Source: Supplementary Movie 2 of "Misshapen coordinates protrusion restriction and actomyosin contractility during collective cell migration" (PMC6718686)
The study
The authors work on border cells in the Drosophila ovary, a small cluster of 6-10 somatic cells that arises from the follicular epithelium and travels as a group between the giant nurse cells of the egg chamber towards the oocyte. They test what the Ste20-like kinase Misshapen (Msn) does in these cells, using RNAi driven by c306-Gal4.

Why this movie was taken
It compares living, dissected egg chambers at 25 °C, where Msn depletion is only partial. Top panel: control (mCherry RNAi). Bottom panel: msn RNAi. Both express LifeAct::GFP, which labels F-actin, shown in inverted greyscale, so darker means more signal. Spinning-disk confocal, one frame every 3 min; the printed clock (h:min) runs from 00:00 to 05:27. Scale bar 20 µm. Black and red arrows were added by the authors to point out features of interest.

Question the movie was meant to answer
How do the shape, actin-rich outline and movement of the border cells over time compare between control and Msn-depleted egg chambers?

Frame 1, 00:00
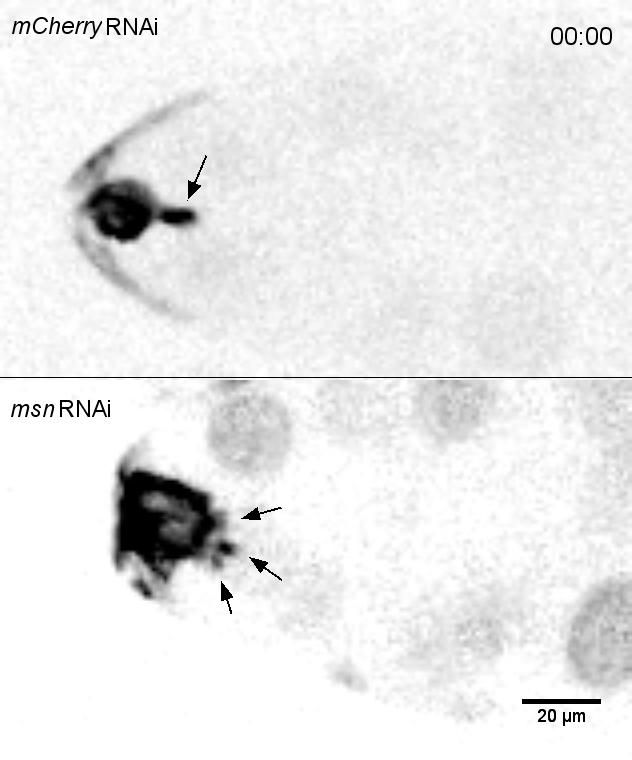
Border cells are follicle cells that leave the anterior epithelium as a cohesive group, with a pair of polar cells at the centre, and squeeze between nurse cells toward the oocyte, which lies to the right in both egg chambers. In earlier work, oocyte-derived ligands acting through PVR and EGFR favour Rac-driven protrusion at the front, E-cadherin grips the nurse cells, and actomyosin contraction helps the cluster detach and keep its shape. Msn belongs to a kinase family linked to cytoskeletal and adhesion control, so partial depletion asks whether the cells can still organise protrusions, round up and leave.

Both groups are still at the anterior tip. The control cluster is already compact, about 17 µm across, and extends a single actin-rich protrusion roughly 10 µm toward the oocyte, with thin follicular epithelium flanking it. This suggests one leader direction has been chosen. The Msn-depleted cells form a broader, angular mass, pressed flat against the anterior end, with several short protrusions along the front (arrows) rather than one dominant extension. Some of its width may come from adjoining anterior follicle cells, because dense LifeAct signal hides the cell borders. The pale discs are probably nurse cell nuclei. One frame cannot yet separate a delay from a failure to detach.

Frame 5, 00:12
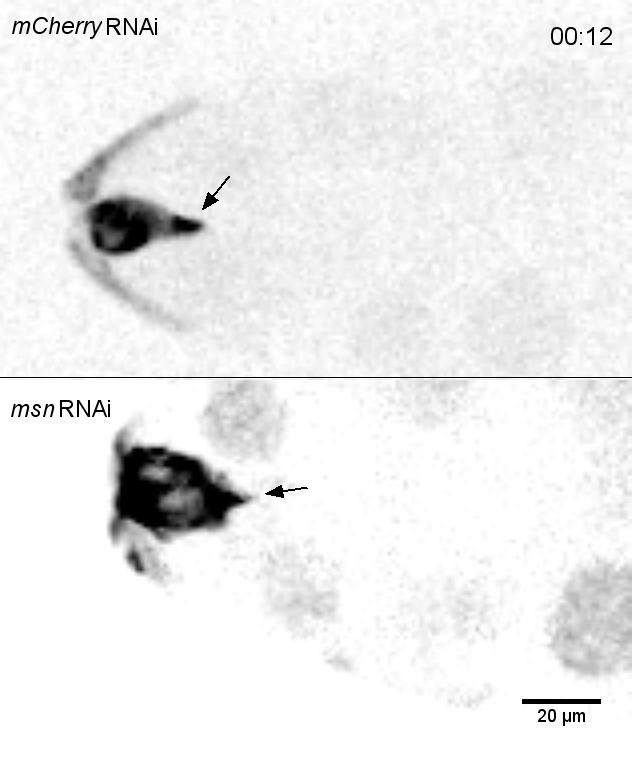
The control cluster keeps a single leader direction. Its front protrusion persists throughout, and its base widens until body and protrusion form one teardrop, as if the leader cell's body is being drawn into the extension. A slightly clearer gap now separates its rear from the anterior epithelium, perhaps the start of detachment, though the shift is only a few micrometres.

The Msn-depleted cells resolve their competing protrusions, at least for these few minutes. Three short extensions become two within 3 min, and by 9 min one actin-rich spike remains, which lengthens and thickens into a wedge by 12 min. Partly depleted cells can therefore still concentrate actin at one front facing the oocyte, although this is too short a time to say that they hold such a choice. Their rear stays broad and flush with the anterior end, so the mass is being stretched forward rather than moved. Probably rear adhesion, or too little contraction to release it, holds them, but 12 min is too short to exclude delay.

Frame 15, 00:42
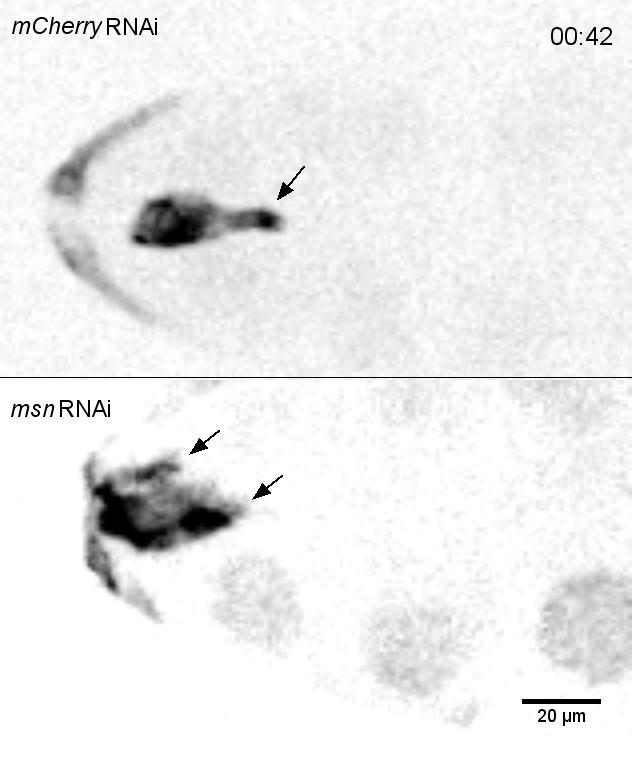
The control cluster has now detached and is migrating. Its rear lay about 5 µm from the outer anterior edge and is now about 20 µm away, with most of that gained after 00:21; from about 00:33 no LifeAct signal bridges the gap. The leader protrusion first thins to a slender process. From about 00:33 its base broadens and the body elongates behind it, consistent with the front gripping nurse cells while rear contraction brings the body forward. One leader direction persists throughout, with only a small bump on the rear flank, marked at 00:39 and gone 3 min later.

The Msn-depleted cells extend without leaving: their front reaches only about 5 µm farther from an anterior edge they still touch. Extra protrusions keep returning, a second at 00:18, one alone at 00:21, then three by 00:33, so the single front does not last. One flank separates into an actin-rich side arm that persists to 00:42. Protrusive activity is therefore intact, but restraint of side protrusions and rear release look impaired, probably through weak contractility or altered adhesion. LifeAct alone cannot distinguish these.

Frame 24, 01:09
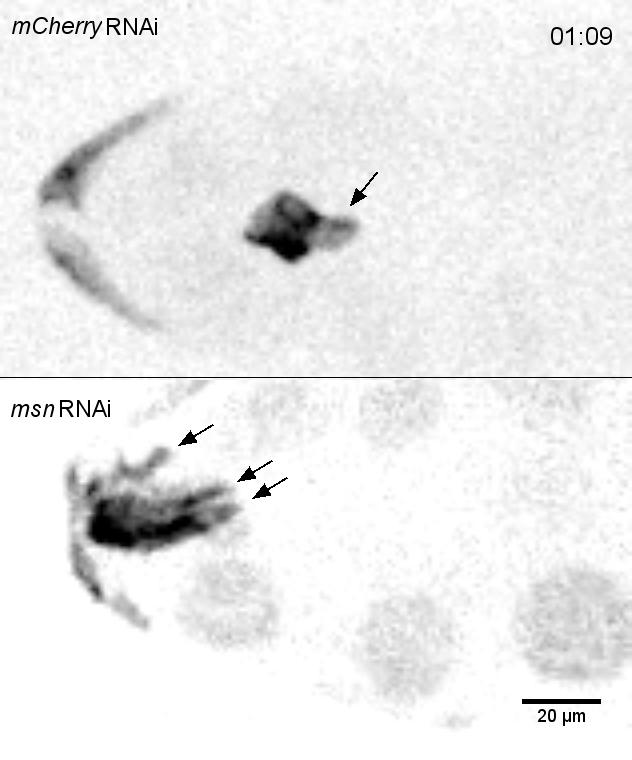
The control cluster moves quickly, in a cycle of front grip and rear retraction. Its front advances fairly steadily, while the rear stretches into a short tail at 00:51 and shortens by several micrometres within 3 min, probably as adhesions release under actomyosin tension. The rear gains about 30 µm and the front only about 20 µm, so the cluster becomes more compact. Its gap from the anterior epithelium exceeds 50 µm, yet the one leader protrusion remains, thinning around 01:00 and broadening again by 01:09.

The Msn-depleted cells keep spending actin on protrusions without making headway: their front gains only about 2 µm relative to the anterior edge. Authors' arrows mark two, then three, then five protrusions at 01:00, before two parallel front prongs and the splayed side arm remain. The cells therefore seem to pull separately. A slight gap behind the main mass by 01:09 may signal loosening, though it still appears tethered at one corner, so delayed detachment remains possible.

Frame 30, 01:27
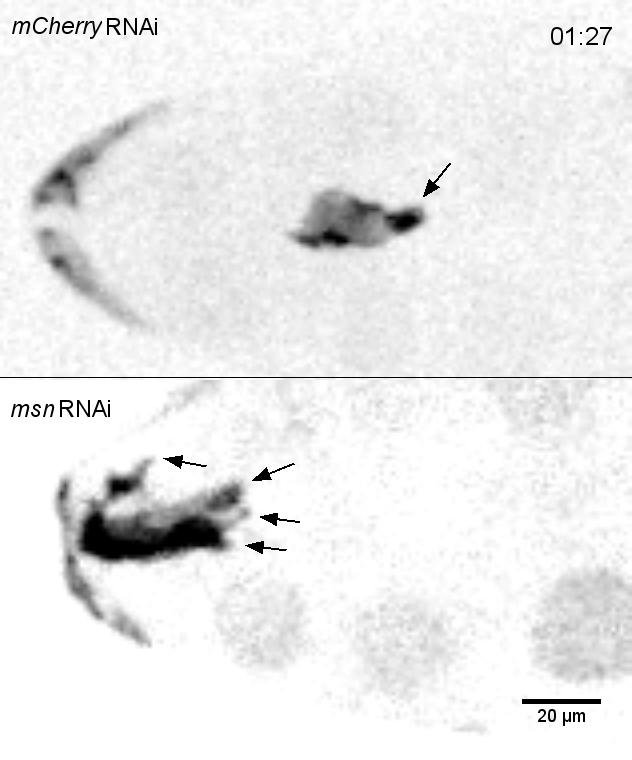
The control cluster advances like an inchworm. The leader protrusion shoots forward nearly 10 µm by 01:12, leaving a thin neck and swollen tip, then barely advances until 01:18 while the body begins to catch up and the neck thickens. A second extension follows, and by 01:24 F-actin is concentrated at the leader tip. Over 18 min the front gains about 18 µm relative to the anterior epithelium and the rear about 13 µm. The new tip actin probably marks renewed assembly or contraction in a grip on nurse cells, although LifeAct cannot show adhesion.

The Msn-depleted cells still divide their effort. Their front prongs merge briefly, then separate into three by 01:24, while the side arm condenses into a dense knot with a thin spike. The front gains only 3–4 µm and the narrow rear gap does not clearly widen, so the possible loosening has not progressed. Actin also becomes denser along the main mass, partly perhaps a focus effect, without producing forward travel. Actin assembly therefore seems less limiting than coordination between cells or rear release.

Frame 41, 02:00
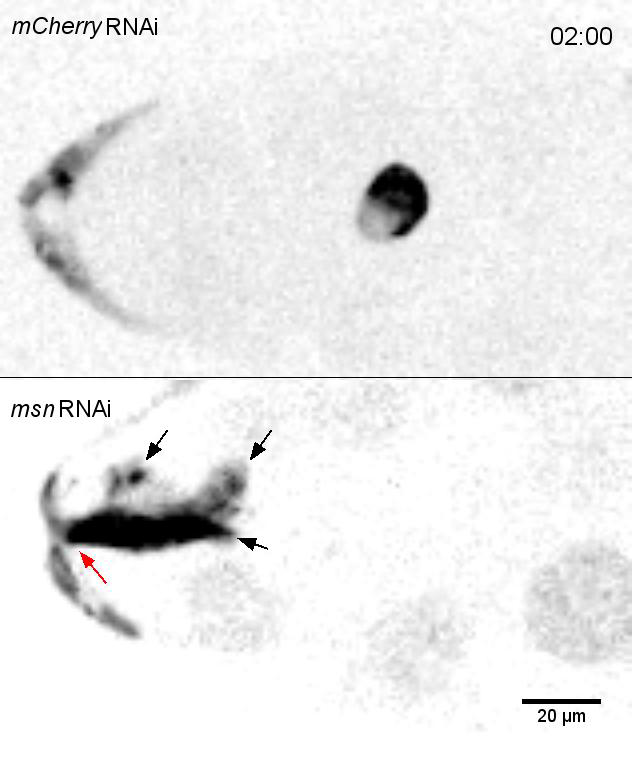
The control cluster switches from elongated, single-leader crawling to a compact, rounded form. Its leader protrusion thins by 01:33 and is absorbed by 01:36, leaving dense F-actin at the front, while a thin tail trails until about 01:42. By 01:48 no protrusion is visible. Rear retraction does most of the work: the rear gains about 20 µm relative to the anterior epithelium, the front only about 4 µm. A brief side extension at 01:54 is gone by 02:00. In earlier work, clusters run forward behind external protrusions or rotate with little forward speed, with a continuum between, and cells can exchange places (PMC5382290); the changing position of the actin-rich cells fits such a change of mode, but does not prove it.

The Msn-depleted cells stretch rather than detach. From 01:36 the authors mark the rear corner where they still join the anterior epithelium (red arrow), and by 01:54 the rear has narrowed almost to a point there, so the narrow gap I read as possible loosening was not release. The main mass lengthens into a spindle, while the upper front prong splays outward and the side arm persists. Marked protrusions rise from four to five at 01:51 and 01:57. Traction therefore probably works against a retained rear adhesion, with too little contraction to round the group up.

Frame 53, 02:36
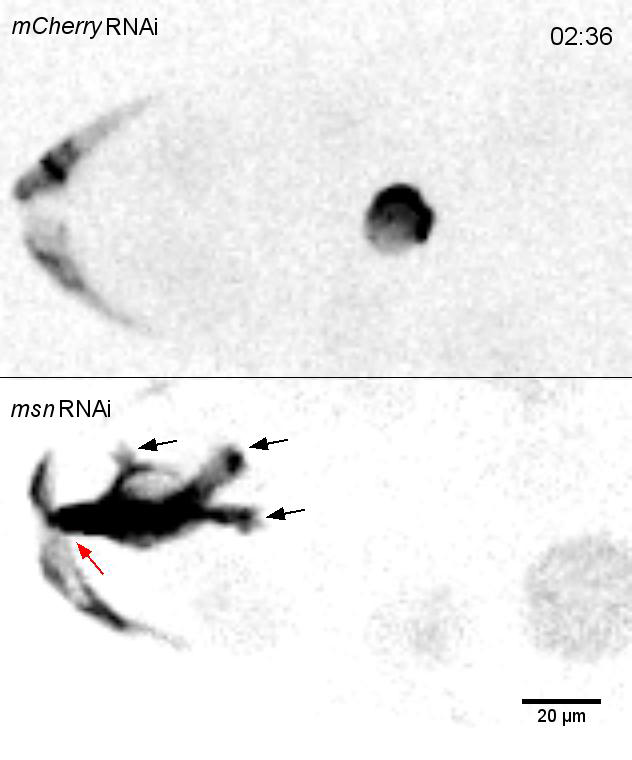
The control cluster has nearly paused. It stays rounded and gains only about 3 µm relative to the anterior epithelium in 36 min, against about 18 µm in 18 min earlier. It becomes angular around 02:06–02:12 with at most short bumps, then rounds up again, while dense F-actin shifts around its leading half before settling as a frontal crescent. The paler cells stay mostly at the rear, so leader exchange is possible but full tumbling is not shown. Without a sustained protrusion, the cluster probably lacks net forward traction.

The Msn-depleted cells still extend rather than travel. The lower front prong grows from a blunt tip into a thin process, reaching about 9 µm farther, with fluctuating tip actin. The upper prong narrows and gains a dense tip by 02:36, and the side arm becomes a stalk joined to the main mass. An actin rim now outlines a pale area between the arms, perhaps a weakly labelled cell. The rear attachment (red arrow) holds throughout, so the prongs probably pull in different directions against a persistent anchor.

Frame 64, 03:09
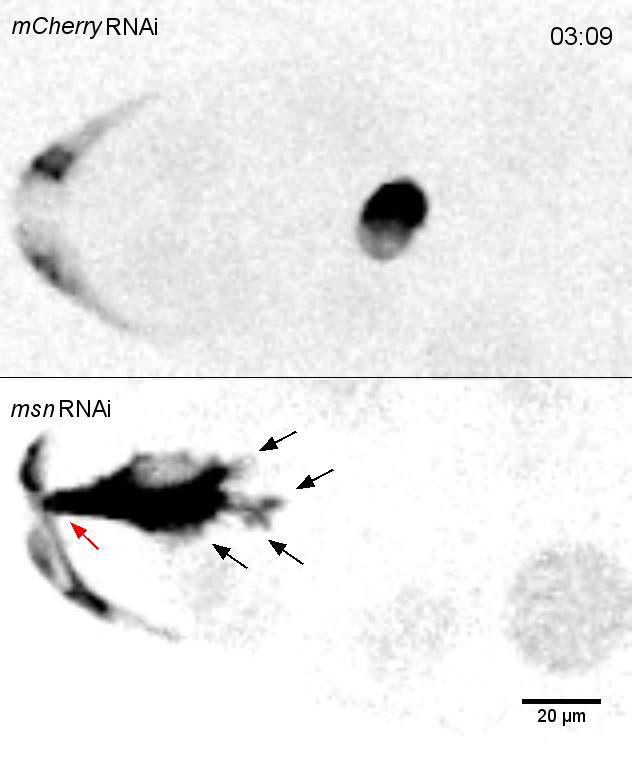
The control cluster remains stalled, with its front no farther from the anterior epithelium than before and perhaps 1–2 µm back. It is not inert. A short protrusion toward the oocyte appears at 02:45 and again at 02:51, the second time with a small one at the rear, and each is gone 3 min later. The cluster then elongates obliquely across its route and is briefly pear-shaped at 03:03, while dense F-actin gathers in one lateral-front half and leaves a paler rear half. Cells are probably rearranging or competing to lead, but no protrusion toward the oocyte is sustained.

The Msn-depleted cells shift mass forward while staying anchored. The upper prong shortens into the body and the side arm folds in by 03:09, smoothing the actin rim around the pale area, which supports a weakly labelled cell within the group. The main mass becomes club-shaped, and its front gains about 7 µm. New protrusions offset this consolidation: marked ones rise from three to six by 02:57, fall to three at 03:03, return to six at 03:06, then number four, with the leading prong forked. The tapered rear (red arrow) still holds, so local retraction works, but release at the rear still fails.

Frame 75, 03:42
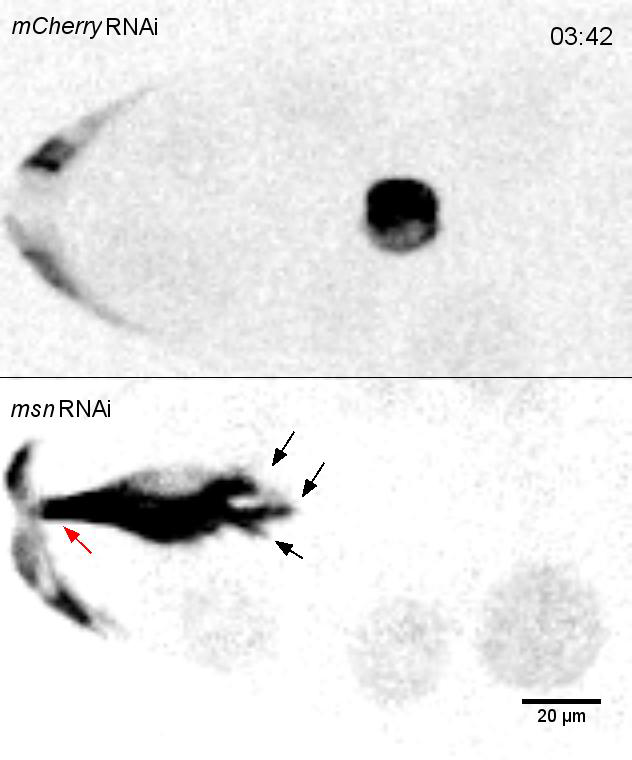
The control cluster tries out leaders and settles on one, but cannot keep it. A thin extension angled off the route appears at 03:15, and by 03:21 a second, pointing toward the oocyte, stands beside it. The off-axis one is gone by 03:24. The survivor broadens into a cone by 03:30 and has been absorbed by 03:33; a short bump returns on the same side by 03:39 and is gone at 03:42. Competing protrusions therefore also arise in the control; here they are resolved within minutes, probably through communication between cells. The cluster gains some 3–4 µm relative to the anterior epithelium, ending the stall.

The Msn-depleted cells do not make that choice in this interval. The forked leading prong consolidates and the upper prong thickens, leaving two blunt, parallel prongs by 03:30, with a third process still marked at 03:42. The front gains about 6–7 µm as the body slims. The rear link looks paler at its junction with the epithelium, and the dense tail has shifted about 3–4 µm from the anterior edge. This may be weakening adhesion or a focus change, but complete detachment is not shown.

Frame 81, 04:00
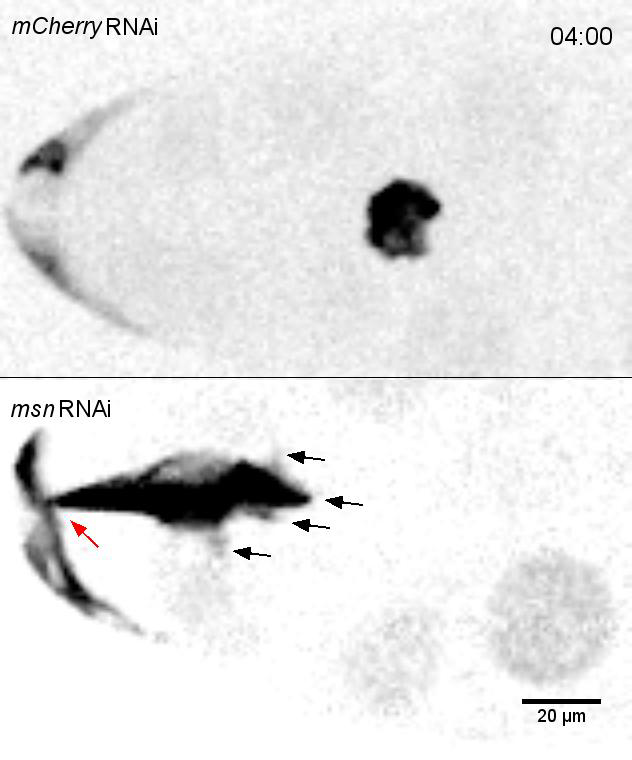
The control cluster is rearranging in place: its paler part swings from one flank to the front by 03:48, which suggests that cells turn around the group, though a focus change could contribute. A dense tip then forms at the front by 03:51, and a second, weaker bump joins it at 03:54. Both are blunt by 04:00, with a notch between them. Neither becomes a sustained leader, and the cluster gains almost no ground, so even normal cells do not always resolve this competition promptly.

The Msn-depleted cells now merge their two parallel prongs into one actin-rich wedge, complete by 04:00, so they can still settle on one leading front. Fine protrusions nevertheless continue at the sides, including one growing from the trailing flank from 03:54, and the authors mark four in all. The front gains only about 2 µm relative to the surrounding tissue. The tail thins from a blunt end to a point still touching the anterior epithelium (red arrow), so the suspected weakening has not become release. Tension on a retained adhesion probably draws it out.

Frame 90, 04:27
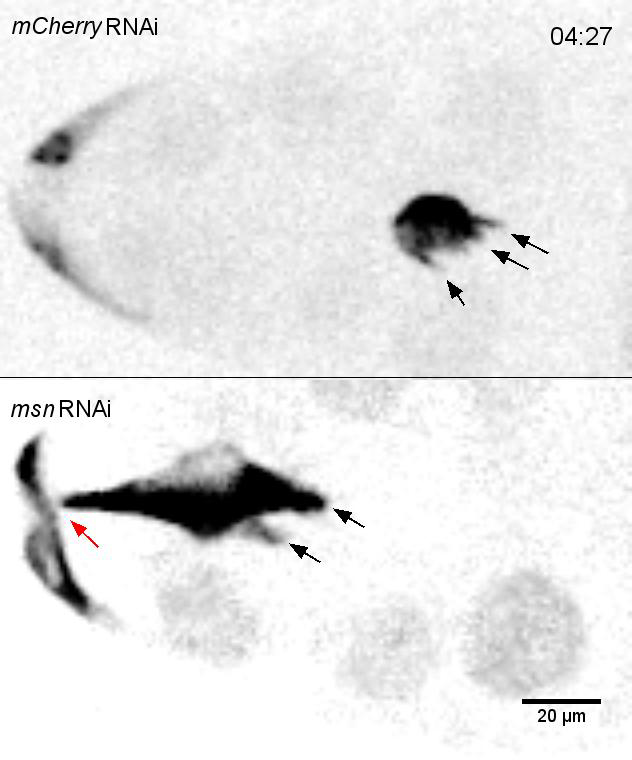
The control cluster resumes its grip-and-pull travel. Two short protrusions at 04:06 resolve by 04:12 into one stout, actin-rich process, and only then does the rear advance, gaining about 5 µm relative to the anterior epithelium by 04:18. This sequence supports the idea that a dominant leader had been the missing source of net traction. The process then thins and shortens, and three protrusions are marked from 04:24 as the body stalls again. Dense F-actin arcs over one half while the paler cells extend from the other flank, so several cells are probably probing at once.

The Msn-depleted group keeps its leading wedge and loses side protrusions, from four marked to two, although one flank process persists and grows. Front and tail both shift forward about 3 µm, so for once the group translates rather than stretches. A narrow pale gap now lies between the tapered tail and the epithelium (red arrow). Rear adhesion may be giving way late, but a thin or out-of-focus link could remain.

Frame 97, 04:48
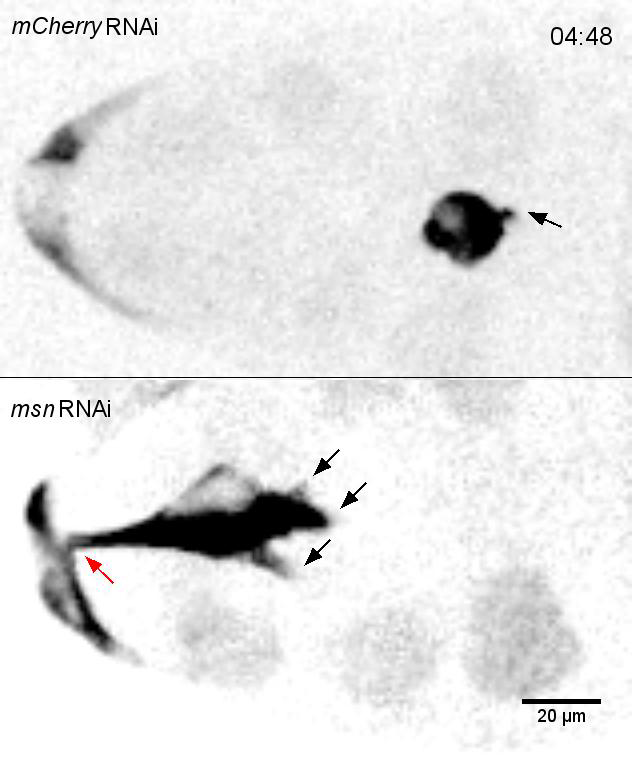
The control cluster regains ground by pulling in its protrusions and rounding up. Three protrusions are still marked at 04:30, one of them at the rear flank; they reduce to two short front ones by 04:36, none at 04:42, then a new small one facing the oocyte from 04:45. The body gains about 5–6 µm relative to the anterior epithelium, mostly at the rear between 04:30 and 04:36. A short advance therefore does not need one dominant leader, as I had suggested; contraction around existing grips is probably enough. The paler region moves from the lower flank to the upper rear, consistent with cells turning, although focus could contribute.

The Msn-depleted group makes no headway: its front may even slip back 1–2 µm relative to the anterior edge. The thinning tail remains joined to the epithelium at 04:48 (red arrow), so the gap I noted was not release. Marked protrusions rise from two to four by 04:42, then settle at three. One of them, marked at 04:33 and again at 04:39–04:42, is the outer apex of the pale cell, as the actin rim around it sharpens to a peak. Protrusion continues, but rear anchoring still prevails.

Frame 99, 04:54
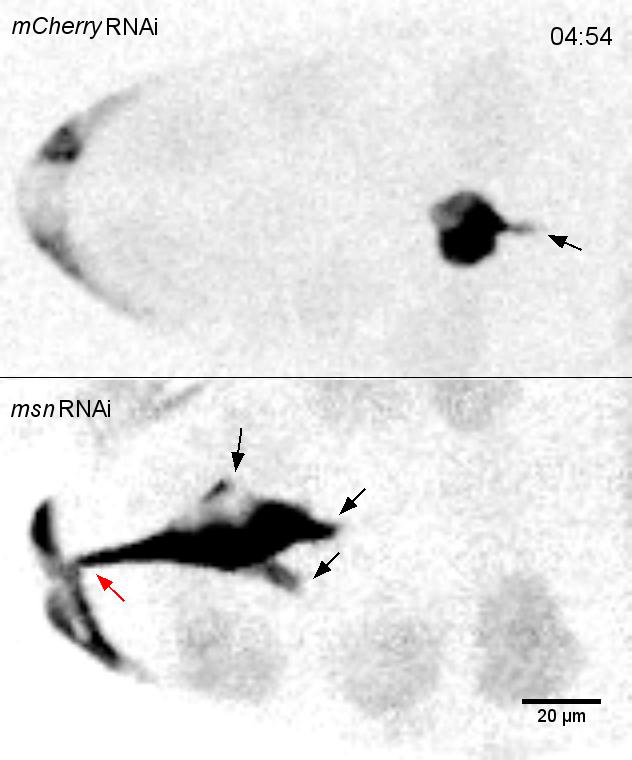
The control cluster rebuilds a single leader: the small bump facing the oocyte grows into a slender process, from about 3 to 8 µm in 6 min, with no competing protrusion. The body has barely followed. Its front stays put relative to the anterior epithelium and its rear draws in by perhaps 2 µm, so protrusion comes before travel, as in earlier cycles. The paler cells stay at the upper rear, giving no further sign of turning.

The Msn-depleted cells redistribute protrusions rather than reduce them. The leading wedge sharpens to a point and the small process beside it disappears by 04:54, but the pale cell's outer edge now gathers actin into a short streak that the authors mark, and the opposite flank keeps a stout process. Most of the group's apparent shift is shared by the whole egg chamber, leaving about 1 µm of real gain. The rim around the pale cell fades elsewhere, perhaps through focus. The tapered tail remains joined to the epithelium (red arrow), so the anchor still holds.

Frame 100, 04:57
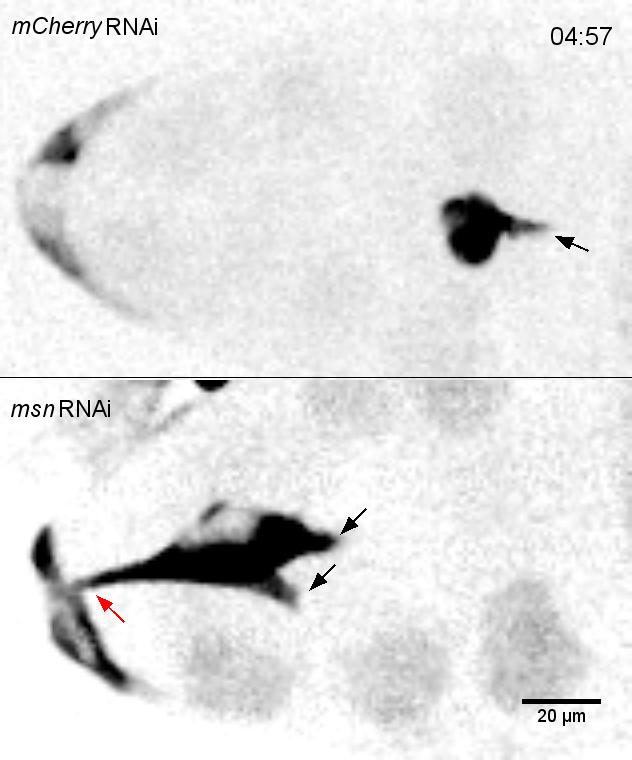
The control cluster begins to turn its single leader into movement: the process reaches about 4 µm farther and its base thickens, while the rear gains only about 1–2 µm relative to the unmoved anterior epithelium. The front still leads, but the body starts to follow within minutes of the process growing, which fits the front gripping nurse cells while contraction brings up the rear. The paler region at the upper rear shrinks and darkens, perhaps through cell turning or focus, which makes the rear edge uncertain.

The Msn-depleted group gains no measurable ground. Most of its displacement comes from the egg chamber shifting and tilting, and the distance from anterior edge to leading tip hardly changes. The flank process becomes denser and joins the body through a broader base, so two marked protrusions remain. The actin streak now caps a clearer pale cell and is no longer marked, so it could be cortex rather than a protrusion. The tail looks thinner and paler near its junction but is still connected (red arrow), so release remains unproven.

